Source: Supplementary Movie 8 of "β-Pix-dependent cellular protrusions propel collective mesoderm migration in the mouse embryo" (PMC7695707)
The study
The authors film living mouse embryos in culture around E7.5, when mesoderm lies between two epithelia, the epiblast and the visceral endoderm. They compare wild-type embryos with embryos lacking β-Pix (Arhgef7), an activator of Rac1 and Cdc42, in epiblast-derived cells, to test what it does in mesoderm cells.

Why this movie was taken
It is a high-resolution wild-type view of the interface between the mesoderm and the endoderm. The embryo expresses membrane-GFP (green), which outlines cell membranes; the Cre line used for this movie is not stated, so which layers are labelled is not certain. Single panel; the layers are not labelled in the frames. Each frame is a projection of confocal sagittal sections, 6 µm thick in total (the unit is garbled in the source), taken every 5 min for 1 h. Clock in h:min, 00:00 to 01:00. There is a scale bar at top right, but its value is not legible.

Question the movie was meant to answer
What do the edges of cells at the mesoderm–endoderm interface look like, and how, if at all, do they change over an hour?

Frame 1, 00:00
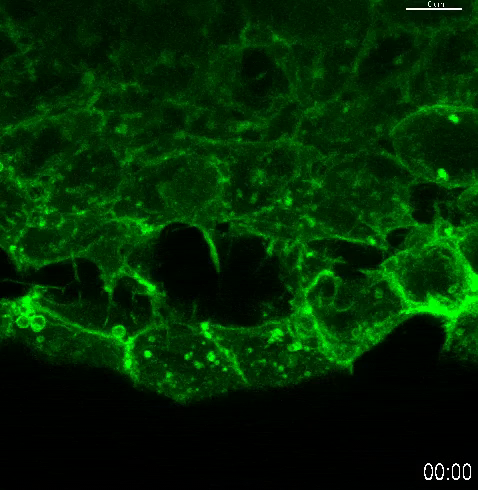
This is the flank of a gastrulating mouse embryo, where mesoderm cells that have left the epiblast through the primitive streak migrate between the epiblast and the outer visceral endoderm. Mesenchymal cells like these generally move by extending actin-driven protrusions, with Rac1 promoting broad lamellipodia and Cdc42 often filopodia; β-Pix activates both. This wild-type embryo therefore shows the normal behaviour against which the mutant can be judged.

The outermost cells, bordering the dark medium, are probably visceral endoderm: they form a layer with sharp lateral junctions, interrupted by one notch, and hold bright puncta and membrane-ringed vesicles. Visceral endoderm is rich in endocytic vacuoles and lysosomes, but its large ones are apical and most prominent extraembryonically (PMC6629654), whereas the main cluster here sits at the inner border, so the fit is partial. The more loosely outlined cells inside are probably mesoderm, perhaps with epiblast deeper still.

Between the two, the tissues touch only in places. Unlabelled spaces, probably fluid- and matrix-filled, separate them, and membrane bridges span the gaps. Mesoderm-side cells send several hair-thin processes and one thicker, tapering one into these spaces, some pointing at the endoderm. In other embryos, mesoderm cells touching the visceral endoderm send dense, thin protrusions toward its basement membrane (PMC6450669), so most are probably mesodermal filopodia. Retraction fibres left as cells pulled apart, or a thin sheet cut edge-on, could look alike; whether they extend, retract or persist should help to tell.

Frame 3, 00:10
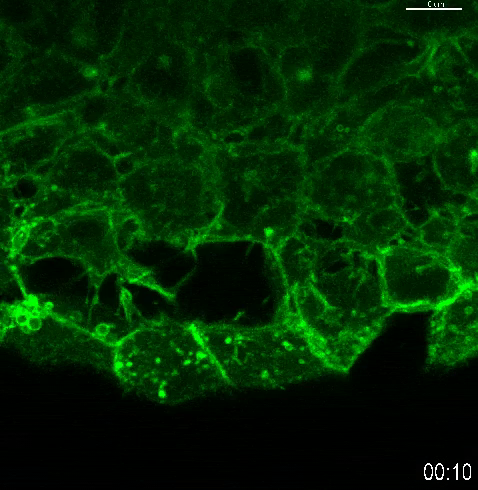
Mesoderm-side cells are remodelling their free edges within ten minutes at most, while the endoderm stays comparatively steady. The 00:05 frame only repeats the 00:00 image, so the pace inside this interval is unknown. The thick process that tapered into the largest space is gone. From about the same place, a much thinner strand now bends across to meet the tip of a pointed projection from the neighbouring cell, which reaches further into the space than before. That could be the same process thinned and swung round, or a new contact; two images cannot tell. Nearby, a leaf-shaped process now points at the endoderm, and the fine filament once crossing the adjacent gap is no longer visible.

Such turnover suits actin-driven protrusions that probe and retract, and argues against most of these being static tethers. The endoderm keeps its main lateral junctions and vesicle cluster. Further along, a curled membrane inside an outer cell has given way to short strands, perhaps membrane ruffling. Deeper outlines have also changed, but a focal shift could explain that.

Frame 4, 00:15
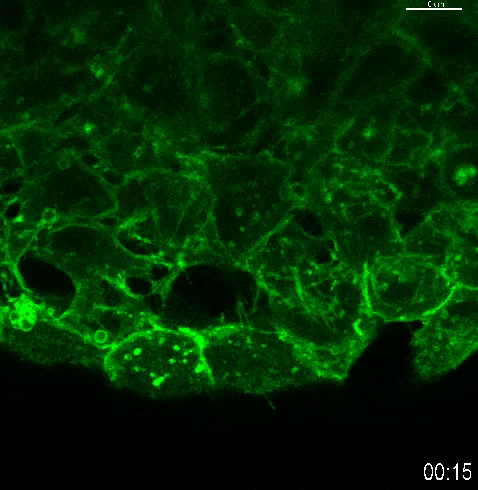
Mesoderm-side cells appear to be closing in on the largest space and engaging the endoderm across it. The space's inner margin now lies nearer the endoderm and is rounded, and on one flank a fine, forked process reaches down to the endoderm's inner surface. Such branching suits filopodia or a ragged lamellipodial edge probing that surface, though retraction fibres remain possible. The thin strand and pointed projection that met at 00:10 are no longer recognisable; a broader membrane band with short spikes now lies roughly there, so any contact was brief or has been reorganised.

Outlines deep in the tissue have also been largely replaced, so a focal shift probably contributes, and the shrinkage and turnover, including that inferred at 00:10, are less certain than they look. The endoderm keeps its vesicle cluster and main junction, although that junction has tilted and the inner membrane beside it is brighter. A short filament now projects from its outer surface, so fine processes may not belong to mesoderm alone.

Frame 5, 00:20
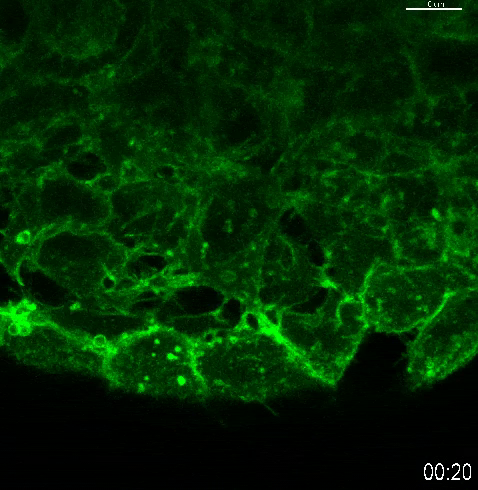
Mesoderm-side cells are now bridging the largest space, so the gap between them and the endoderm is breaking up into smaller pockets. A thin membrane strand spans it, leaving a flattened opening on the inner side. The zone between strand and endoderm is faintly labelled rather than empty, as if a thin lamella has spread there. Where the forked process reached down at 00:15, membrane-rimmed openings now abut the endoderm; its branches may have broadened and joined, though five-minute sampling cannot show this. At the inner margin, a streaky, fan-like band suits a ruffling or filopodia-rich edge. The space near the vesicle cluster has also narrowed, supporting closure, but deeper outlines have shifted again, so focus still contributes.

The endoderm keeps its vesicles and central junction. A neighbouring oblique border is sharper and brighter, which could mean tightened contact or a membrane now seen edge-on. The filament on its outer surface persists, outlasting most mesoderm-side processes.

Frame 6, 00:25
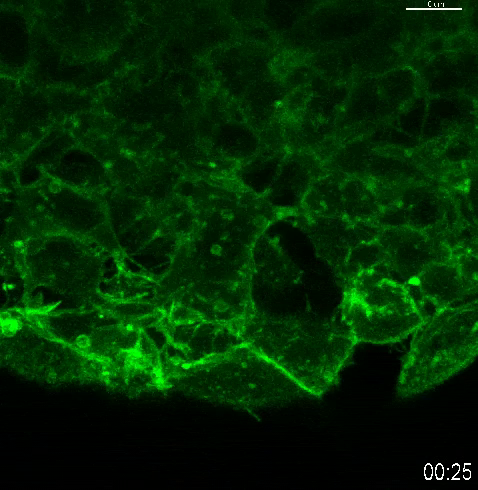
Mesoderm-side cells now meet the endoderm through a dense mesh of short, branched, spiky processes, where strands and a faint sheet bridged the largest space at 00:20. Replacement of smooth rims by spikes within five minutes suits fast actin remodelling, with filopodia or a lamella breaking into ribs, though which layer owns each spike is unclear.

Closure is not uniform: a few cells along, the small gaps that lay in a row now appear as one large cavity, suggesting that neighbouring cells lost contact there. Its smooth wall contrasts with the spiky mesh, and faint membrane within it may be a cell face or thin sheet.

The endoderm no longer looks steady. The cell with bright puncta and its central junction are unrecognisable, replaced by a star-shaped membrane patch, while another outer cell shows bright internal folds, perhaps ruffles. The oblique border and outer filament persist but have shifted together, so drift and refocusing may explain part of this, including the apparent narrowing reported earlier.

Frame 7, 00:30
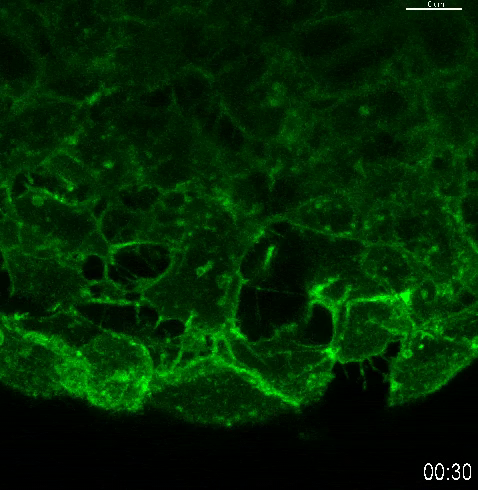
Mesoderm-side cells have reopened part of the interface, but only locally: smooth-rimmed openings replace some of the spiky mesh of 00:25 beside the endoderm, while the total empty space has not clearly grown since then. Contact therefore seems patchy and unstable rather than steadily sealing, although refocusing could mimic some of this opening.

Fine, straight threads cross the largest oval opening, and short stubs hang toward the endoderm from the membrane band below it. The oval was already visible at 00:25 as a narrower, thread-crossed gap, so its threads could be retraction fibres drawn out as it widened, or bridges that were there before. Stubs with free tips look more like filopodia.

The large cavity further along persists, but thin threads and a branched, bright-edged process now subdivide it, which suggests renewed bridging. Its neighbour has put out a row of short spikes into the dark notch in the outer layer, where its edge was smoother before. These are probably filopodia, reaching into a real gap or over an unlabelled cell.

In the endoderm, a rounded, bright-rimmed cell occupies the site of the star-shaped patch, and the outer filament is gone.

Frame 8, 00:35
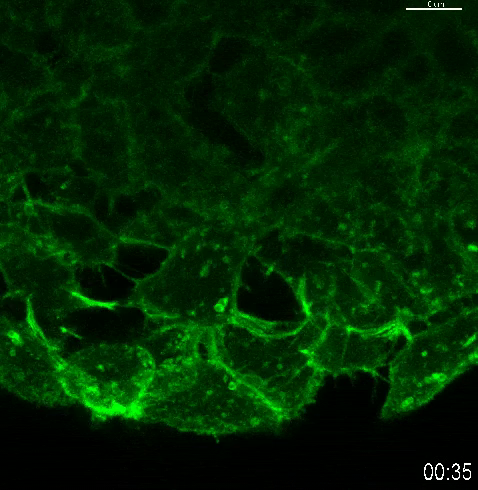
The mesoderm-side cell beside the large cavity has probably spread into it. The branched process and crossing threads of 00:30 are gone, faintly labelled membrane occupies the cavity's far side, and a smaller triangular space remains behind a thick, smooth edge. This suits finer processes being replaced by a broad lamella, although a focal shift could contribute. Along the endoderm side, bright curved membranes now lie nearly parallel, probably overlapping or folded sheets seen edge-on; a similar layered band has formed a cell further along.

The spikes in the outer notch have mostly shortened to stubs within five minutes, as retracting filopodia would, while a fine strand at one end now reaches the neighbouring outer cell. In the other group of spaces, the oval opening has lost most of its threads, but the small round gap beside it has widened and carries short spikes on its rim. Closure and opening therefore proceed side by side.

In the endoderm, the oblique border persists, and the rounded cell now concentrates membrane into a bright cap on its outer face, where its rim was only mottled before. Packed apical microvilli or a contracting apical surface could do this.

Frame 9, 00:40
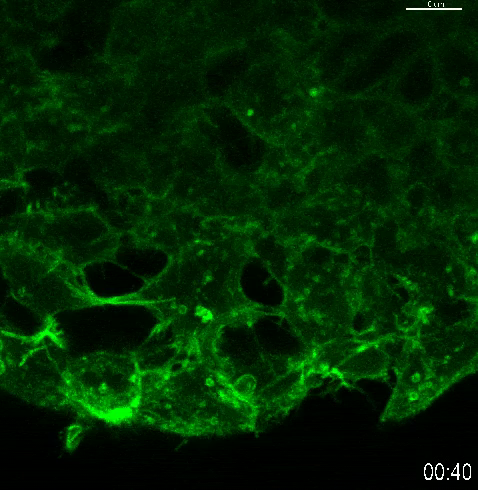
Mesoderm-side cells have linked up along the spaces nearest the rounded endoderm cell, even as the opening between that link and the endoderm has roughly doubled in area. The short bright edge there is now a continuous, taut-looking band whose strands fan out at one end and taper to a fine process over the neighbouring cell at the other. Overlapping processes from adjacent cells, or a sheet seen edge-on, would both look like this. The openings on either side have smooth, rounded rims, whereas the larger one is faced from its two ends by a brush-like tuft and a streaky fan, probably small lamellae with filopodial ribs. Cells here thus tighten contacts with one another while the gap to the endoderm widens.

Beside the large cavity, the triangular space has shrunk to an oval, supporting continued spreading. The parallel membranes below it have given way to a dim area crossed by fine threads, so that layering was short-lived, or has left the focal slice.

In the outer notch, branched filaments have replaced the stubs within five minutes, suggesting repeated protrusion. The rounded endoderm cell keeps its bright outer cap; a membrane ring now lies just outside it, possibly a shed vesicle.

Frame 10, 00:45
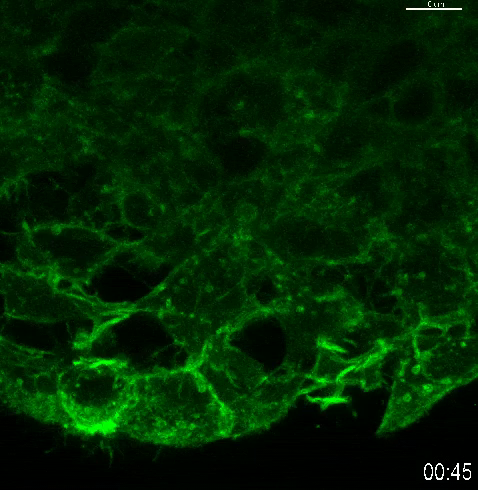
A mesoderm-side cell has probably extended a thick process from the taut band of 00:40 toward the rounded endoderm cell, splitting the large opening in two. The band has splayed into several strands, and the process ends in a frayed, broadened tip, as a ruffling lamella would. Just short of it, bright stacked membrane now lies along the endoderm cell's inner face. This could be a sheet spread over that cell or its own folded surface; a narrow gap remains, so contact is not shown. The brush-like tuft that faced this opening has gone.

Around the neighbouring cavity, the oval space has nearly closed, but beyond its persistent arched border the dim, thread-crossed area has become an empty gap, again pairing closure with opening.

In the outer notch, flat, bright bars have replaced the branched filaments, suggesting lamellae seen edge-on. The endoderm's rounded cell keeps its outer cap, now with fine filaments projecting beneath it; the membrane ring outside has gone, compatible with a shed vesicle drifting off.

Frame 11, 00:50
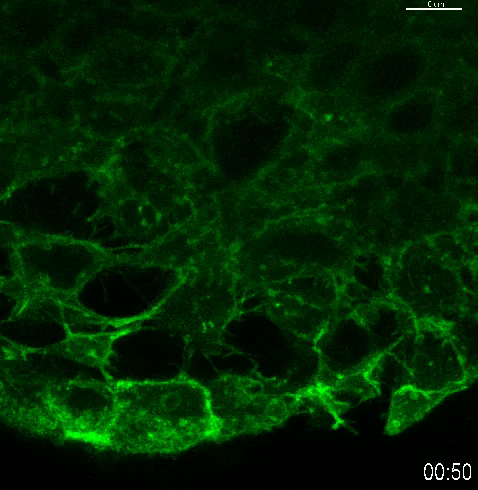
A mesoderm-side cell has probably reached the endoderm. The thick process that stopped short at 00:45 is now a faintly filled, wedge-shaped lamella with a bright concave edge and a few short spikes, and its narrow tip meets the endoderm where the rounded cell borders its neighbour. A lamella spreading between anchored points and pulling taut would look like this. Apparent contact in a projection does not prove adhesion.

The stacked membrane on the rounded cell's inner face has mostly gone, so it was short-lived or has left focus. The neighbouring endoderm cell keeps its bright inner border, now straighter and running into its lateral junction, and a thin strand links its far corner to the mesoderm side. Beyond that, the arched border of the large cavity has given way to thread-crossed gaps, so spaces open as contacts form; overall, empty space at the interface has grown since 00:45.

In the outer notch, a branched, star-like process has replaced the flat bars, another fast remodelling. The rounded cell's outer cap persists but its profile is narrower than at 00:35, as if the cell were constricting or the slice now cut nearer its edge; the filaments beneath it are gone. Deeper outlines have changed too, so refocusing contributes.

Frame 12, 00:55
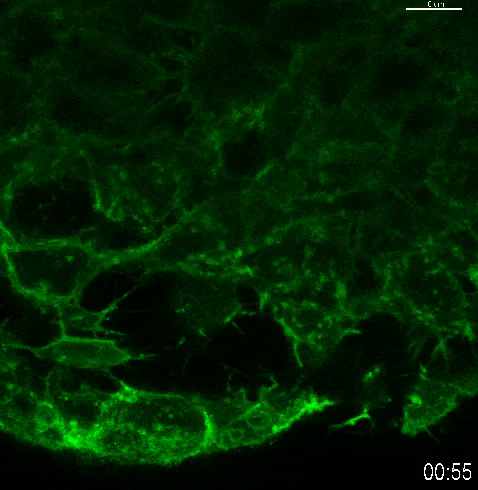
Mesoderm-side cells have largely lost their visible links to the endoderm, so this phase is dominated by separation. The wedge that reached the endoderm at 00:50 is now a spindle-shaped profile, joined to it at most by a thin strand, which suits a short-lived contact pulled out into a retraction fibre. The concave border above it has given way to a forked thread, and the neighbouring spaces have merged into one cavity.

Further along, the membrane column that joined the two layers is gone. A tapering process with a free tip now points across the gap: either its retracted remnant or a new protrusion. Short, irregular spikes rise from the endoderm's inner face, so endoderm probably contributes protrusions too.

The cell edge that lined the outer notch has also disappeared, leaving only haze between the inner cells and the medium, so the layer looks open there. The star-like process now appears as an isolated branched piece, perhaps torn off or connected out of the slice. The nearby lateral junction persists and the endoderm cells beneath the cavity remain recognisable, so refocusing is unlikely to explain all of this opening, though changed deeper outlines suggest that it exaggerates it.

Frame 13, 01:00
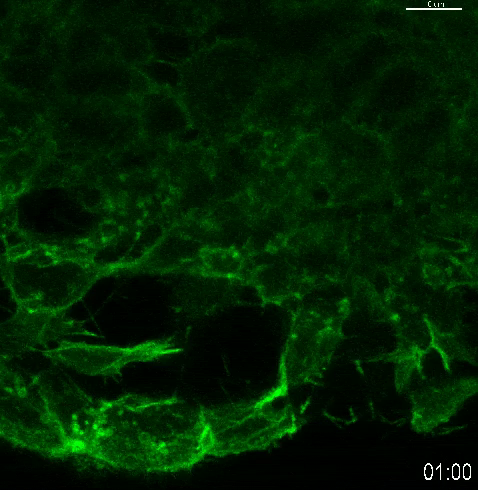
A mesoderm-side cell has probably re-engaged the endoderm on one flank, while the wide cavity beside it remains. Where a tapering process ended freely at 00:55, a continuous cell flank now spans the gap and ends in a thick, bright foot along the endoderm's inner face. This suits a protrusion that spread on contact, though adhesion is not shown and a membrane tilting into focus could look similar. Contact returned only locally: the empty space between the layers is now at its largest, about 1.4 times that at 00:00.

The spindle-shaped cell has lost its visible strand to the endoderm and instead pushes a streaky, brush-like tip into the cavity, probably a lamella ribbed by actin bundles. The endoderm's spikes have given way to layered streaks, and its lateral junction now opens into a small loop. The formerly rounded cell's outer cap is reduced to a narrow bright focus. Beside the outer notch, a fan-shaped process with a forked, curved branch has appeared.

Over the hour, edges at this wild-type interface kept switching among filopodia-like spikes, branched threads and lamella-like sheets, mostly within five to ten minutes. Contacts were made and lost while the space first shrank, to about a quarter of its area by 00:20, then reopened. Which layer owns many of these processes remains unresolved.

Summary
In the gastrulating mouse embryo, mesoderm cells migrate between epithelia, and mesenchymal cells generally do so with actin-driven protrusions promoted by Rac1 and Cdc42. Here mesoderm-side cells met the outer layer, probably endoderm, only in places, across unlabelled, probably fluid- or matrix-filled spaces.

At 00:00 thin processes and one thick one projected into these spaces. By 00:20 a strand and a faint sheet spanned the largest one; a spiky mesh followed at 00:25, and some smooth-rimmed openings at 00:30. A sheet probably spread beside another cavity by 00:35. At 00:45–00:50 a thick process apparently reached the endoderm as a wedge-shaped lamella, then largely lost that link by 00:55. At 01:00 a different cell flank ended in a broad foot on the endoderm, while a spindle-shaped cell pushed a brush-like tip into a large cavity.

Beneath this turnover ran a slower trend: visible empty space at the interface fell to about a quarter of its starting area by 00:20, stayed low until 00:30, then grew to about 1.4 times the start by 01:00.

The outer layer remained more coherent until it opened at a notch at 00:55, but its membranes also changed. The tissue drifts steadily and refocusing probably exaggerates some changes. Adhesion, actin and Rac1/Cdc42 activity were not imaged.

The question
The movie answers it partly. Edges at the interface are varied and change fast: fine filopodia-like spikes, branched threads, possible retraction fibres, and broad lamella-like sheets with ribbed or smooth margins. Most forms are replaced within five to ten minutes. The clearest contrasts are the thick process at 00:00, the strand and fan at 00:20, the smooth and layered edges at 00:35, the splayed process at 00:45, and the brush-like tip and foot at 01:00. Real remodelling at this pace is credible: in the study's Supplementary Movie 10, a mosaically labelled wild-type mesoderm cell near the visceral endoderm replaces filopodia and ribbed fans every five minutes while its body stays recognisable.

The 00:05 frame repeats 00:00, and five-minute sampling of a thin, drifting projection cannot follow single protrusions, distinguish extension from retraction, or consistently assign each to a layer. Mesoderm cells touching visceral endoderm elsewhere carry dense thin protrusions (PMC6450669), so most are probably mesodermal. With no mutant shown here, it says nothing about β-Pix's role.

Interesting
First, the outer layer has a notch bordered by a cell edge until 00:50, with fast-changing processes from 00:30, and open by 00:55. It could be a real gap or an unlabelled cell. Endoderm precursors travel with mesoderm and intercalate into visceral endoderm (PMC6450669); if Cre acts only in epiblast descendants, labelled outer cells might be such definitive endoderm, revising my earlier identification. I hold this with low confidence. Two-colour mTmG imaging with SOX17 and visceral endoderm markers would test it.

Second, an outer cell looks rounded from 00:30 and gains a bright outer cap at 00:35; fine filaments project outward at 00:45. Its profile then narrows, and by 01:00 the cap is a small bright focus. It could be constricting its outer face, rounding for mitosis (no division is seen), or concentrating apical microvilli; a slice moving through a round cell would also narrow it. Imaging H2B, F-actin and ZO-1 together would separate these.

Third, the space between layers closes, then reopens beyond its starting size. The trend holds across detection thresholds, and late endoderm cells stay recognisable as it opens, but its cause is uncertain: lost contacts, accumulating fluid, culture stress or drift to another level of the embryo. Full-depth stacks with an extracellular dye, repeated at lower light dose, would help.

